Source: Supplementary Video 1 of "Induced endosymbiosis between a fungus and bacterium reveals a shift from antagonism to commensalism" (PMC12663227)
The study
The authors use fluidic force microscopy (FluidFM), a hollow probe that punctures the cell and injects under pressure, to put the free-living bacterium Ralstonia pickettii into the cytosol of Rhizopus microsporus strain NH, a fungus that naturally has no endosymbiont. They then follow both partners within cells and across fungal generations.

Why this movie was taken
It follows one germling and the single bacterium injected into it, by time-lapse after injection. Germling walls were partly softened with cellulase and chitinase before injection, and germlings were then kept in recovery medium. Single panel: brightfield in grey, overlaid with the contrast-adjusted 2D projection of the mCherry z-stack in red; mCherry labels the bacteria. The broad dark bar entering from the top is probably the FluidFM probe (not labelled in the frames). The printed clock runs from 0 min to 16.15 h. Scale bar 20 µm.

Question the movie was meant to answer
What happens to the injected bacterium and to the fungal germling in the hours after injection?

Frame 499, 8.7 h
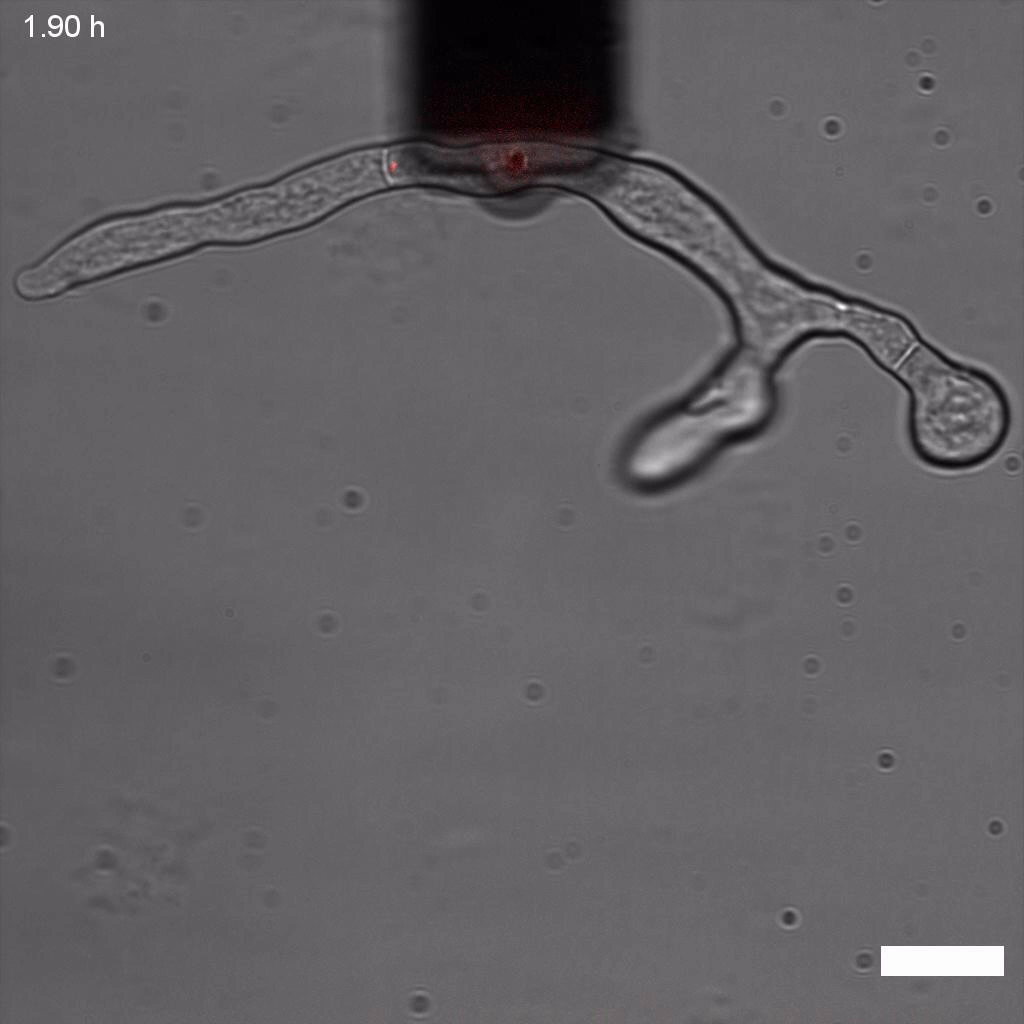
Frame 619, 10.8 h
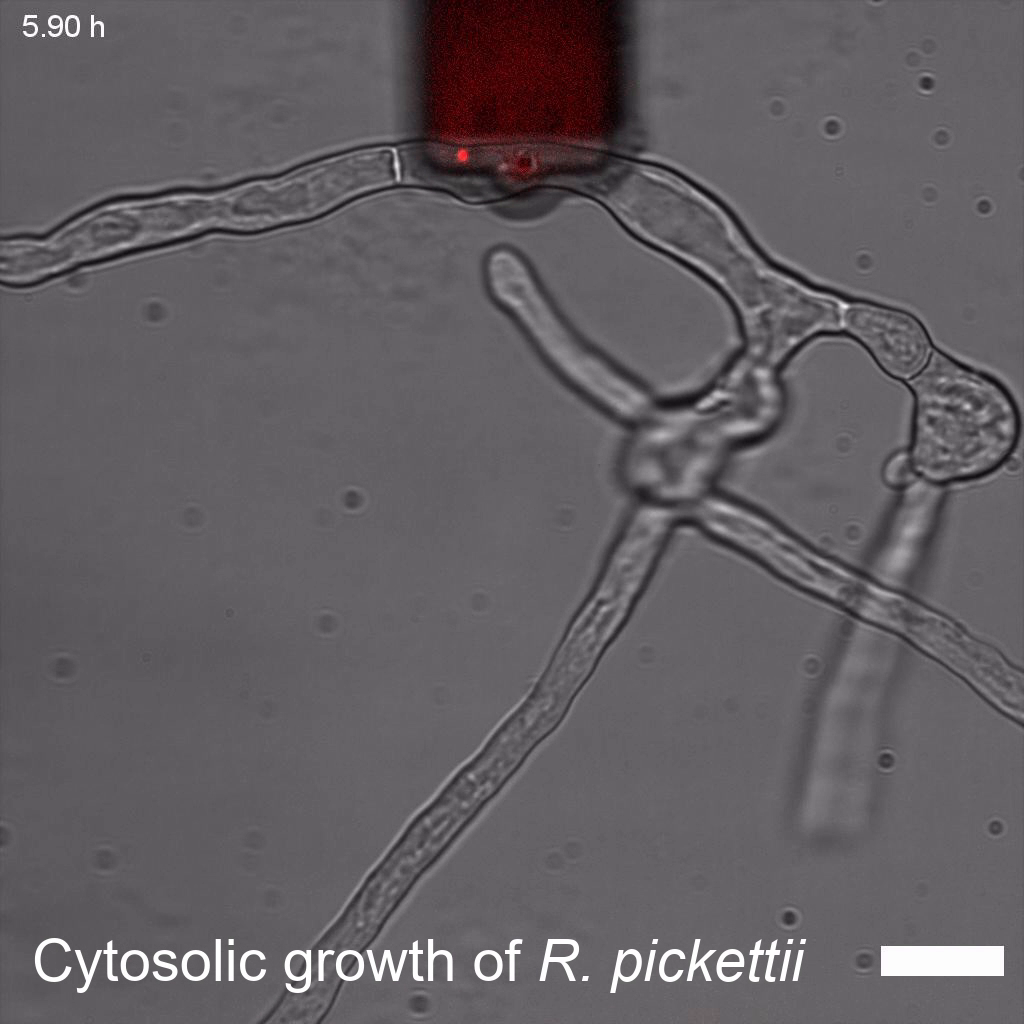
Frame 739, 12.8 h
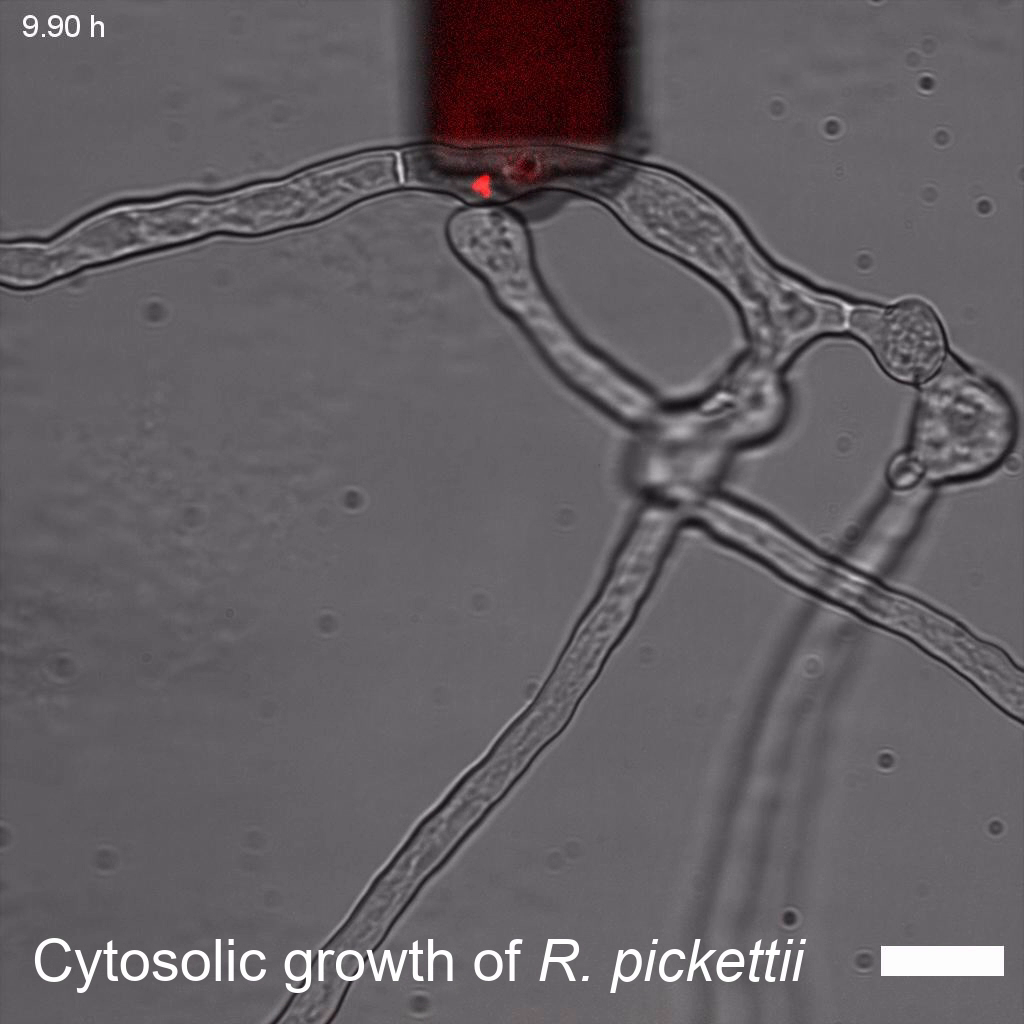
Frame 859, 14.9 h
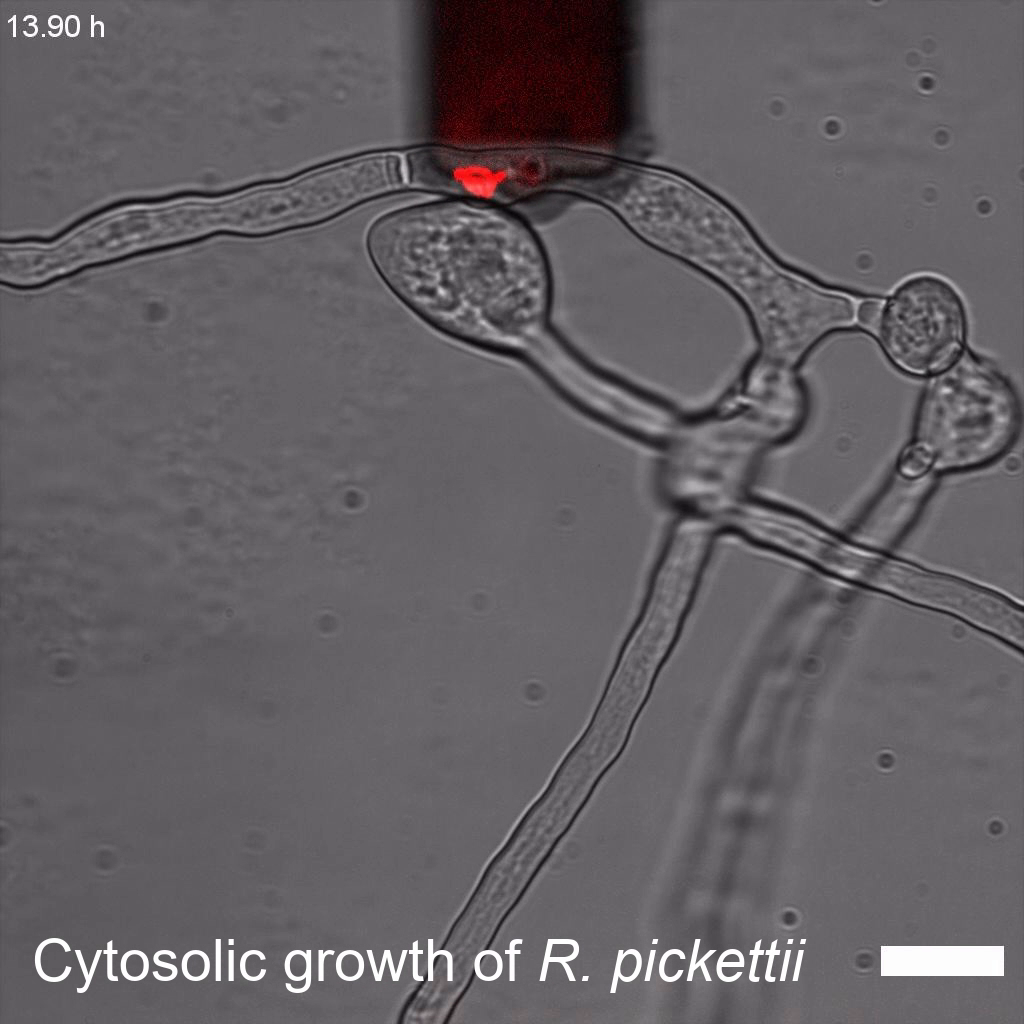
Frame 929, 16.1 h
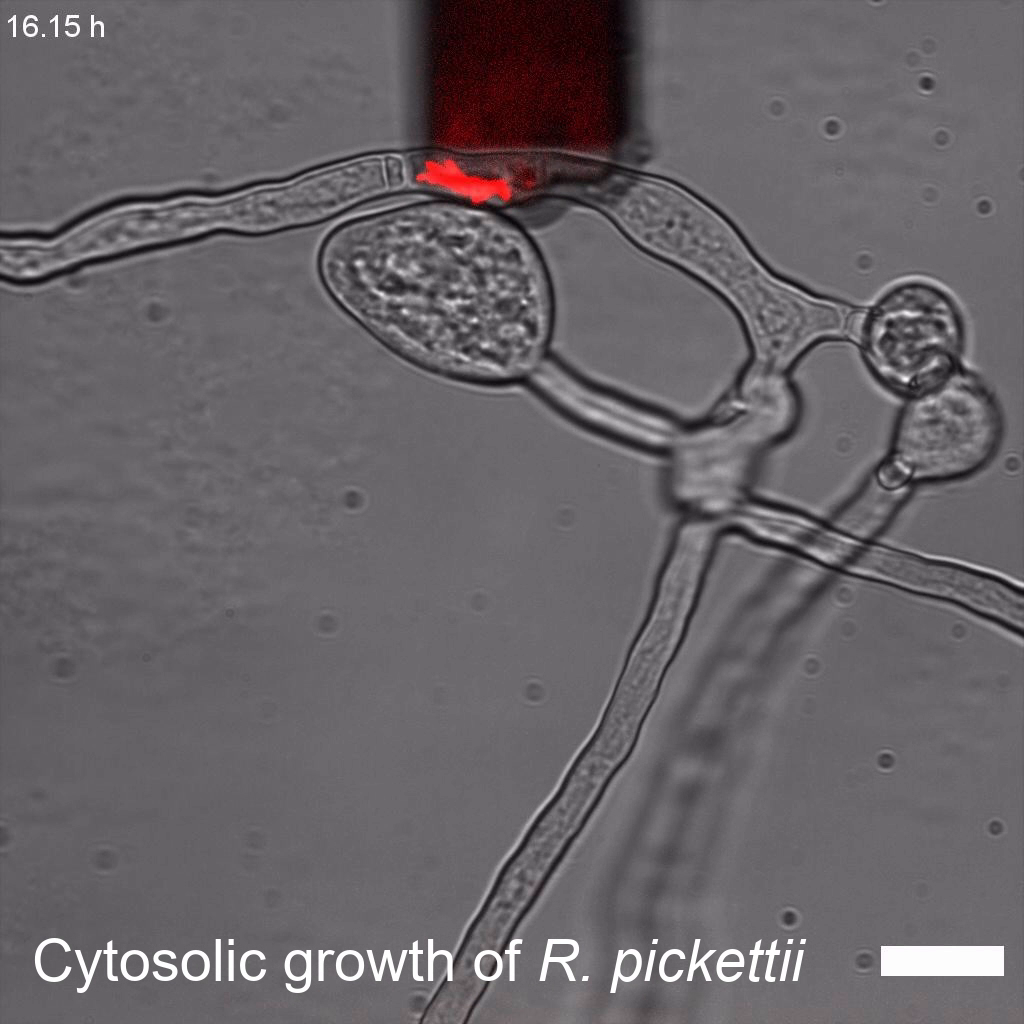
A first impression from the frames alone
The giant swelling may be a reproductive or storage structure, such as an abortive sporangium initial. Seen: the tip grows into a smooth egg-shaped body about 38 by 28 µm on a narrow pale stalk. It fills with dense coarse granules, passes through a stage with a ring-like core (about 11.65-13.4 h), then levels off in size. Established: Mucorales make sporangia by swelling a hyphal tip that fills with multinucleate cytoplasm, and can also form giant swollen cells under stress. Inference: ordered filling and a size plateau resemble a developmental programme more than simple overflow of blocked growth. No spores, columella or basal wall are demonstrated, and the asymmetric shape and submerged position argue for caution. It matters because a structure taking cytoplasm from the injected segment could affect whether bacteria reach the next generation.

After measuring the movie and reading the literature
Stalled fungal tip balloons, then suddenly shrinks
In the one injected fungal germling filmed, a side branch nearly stopped and thickened slightly before visible contact, widened further on touching the injected hypha, ballooned to about 45 by 31 µm, and then lost about a fifth of its estimated volume within one 15-minute step; the cause is untested.

This is one swelling in one germling, without a control. Mock-injected germlings, nuclear and wall stains, a z-stack and later imaging were needed and could not be had, so the cause stays untested.

The balloon is real: smooth, stalked and packed with granules. The first reader's developmental case rested on ordered filling and a plateau. The plateau is not there. Projected area rose from 243 to 1024 µm2 between 12.15 and 15.65 h without levelling, then fell 15%, about 22% in estimated volume, in one 15-minute step and stayed down. Dust did not move, and a septum-bounded compartment next to the spore kept enlarging, so drift, scaling or a general focus change is unlikely. Ring-like cores come and go.

The start was earlier than reported. The tip moved 10.6 µm from 3.15 to 3.40 h but 0.7 µm from 5.15 to 6.15 h, with 8-9 µm still separating it in projection from the injected hypha. By 5.40 h its head was 7.9 µm wide on a 6.2 µm stalk. Two results count against a purely internal loss of polarity: the tip moved forward again from 6.15 h, and head width jumped from 7.8 to 11.0 µm as it met the hypha. Contact therefore probably contributed, and hidden contact at another depth is possible.

The late shrinkage suggests a pressure fall or back-flow. The test is mixed: 3 of 6 readable sites on connected hyphae narrowed, while the right hypha, the stalk and a second site on the injected limb did not change beyond scatter. No neck wall is visible, but the stalk is partly out of focus.

A sporangium initial is not supported: expansion is eccentric, size reverses, and no columella, spores or wall are seen. An abortive one, or a stress or storage cell, is not excluded. No mCherry was detected in the swelling in 17 of 17 real frames while the neighbouring cluster grew, so a route for bacteria into it has no direct support here.

The source passages read and the figures and supplements viewed do not describe the balloon. The nearest paper opened reports depolarised, swollen hyphae after narrow channels, Rhizopus oryzae included; injected germlings of this strain can burst where bacteria fill a compartment. What remains new is one partial deflation beside a neighbour that did not shrink.

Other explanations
1. Contact or obstruction as the main trigger (about 25%). For: head width jumps 7.8 to 11.0 µm within 0.5 h at contact and most volume follows. Against: near-arrest and clubbing 1-2 h earlier at a projected gap of 8-9 µm.
2. Abortive sporangium initial (about 10%). For: terminal, stalked, dense contents; the NH strain sporulates without a symbiont. Against: no columella, spores or basal wall seen (weak because of focus); eccentric expansion, left edge from x = 425 to 304 with right edge 540-559; size reverses. Not excluded by 16 h.
3. Stress giant cell, chlamydospore or storage cell (about 12%). For: a septated segment in the same germling also rounds up; swollen Mucor hyphae can be lipid-rich. Against: no thick wall or seal seen; rapid volume loss.
4. Imaging artefact (under 3%): dust stable, neighbour keeps enlarging. A tilt of the body could contribute to the shrinkage, but both axes fell by about 8%.
5. Remote effect of the bacteria: untestable without mock injection; none seen inside.

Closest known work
Nearest: PMC8092280 (opened by word search). Neurospora hyphae leaving narrow channels lose polarity and swell, and stop growing after 2-10 h; its Movie S7 legend reports depolarised Rhizopus oryzae hyphae. Same: slowing then depolarised swelling, same genus. Differs: no channel, R. microsporus, enzyme-treated injected germling. Left as new: only the late shrinkage with a non-shrinking septated neighbour, n = 1.
PMC11560845 (opened by word search): FluidFM injection into the same NH strain; E. coli-filled septated compartments go inactive and occasionally burst. Differs: this swelling has no visible bacteria or septum.
PMC9843973 (opened by word search): lipid in swollen Mucor hyphae; bears on the storage rival, not on tip dynamics.
PMC13143264 (opened by word search): sporulation of cured R. microsporus; returned passages describe no comparable initial.
PMC9882835 (abstract opening only): wall secretion balance, tip bulging in Aspergillus. Older literature on Mucorales giant cells was not found by search, which is not evidence of absence.

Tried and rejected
Rejected: size plateau; drift or rescaling as the cause of shrinkage. Withdrawn from my first draft: that both connected hyphae narrowed (3 of 6 sites did), that the neck was checked at the same focus as the true septa (the stalk is partly defocused), and that contact is an unlikely first cause (widening jumped at contact). Measurement failures: fixed-row tip width showed no widening before contact (9.3, 8.6 µm, includes defocus halo), whereas the perpendicular method did (tip positions partly by eye); first width script bistable for stalk and left hypha; left-hypha widths unusable (scatter up to 0.95 µm); one lower-left site failed at 883 and 889; tip tracker fails after 6.65 h and the first gap values (31.7, 23.5 µm) use an unstable edge; outline leaks at the neck at frame 799, so areas start at 12.15 h.

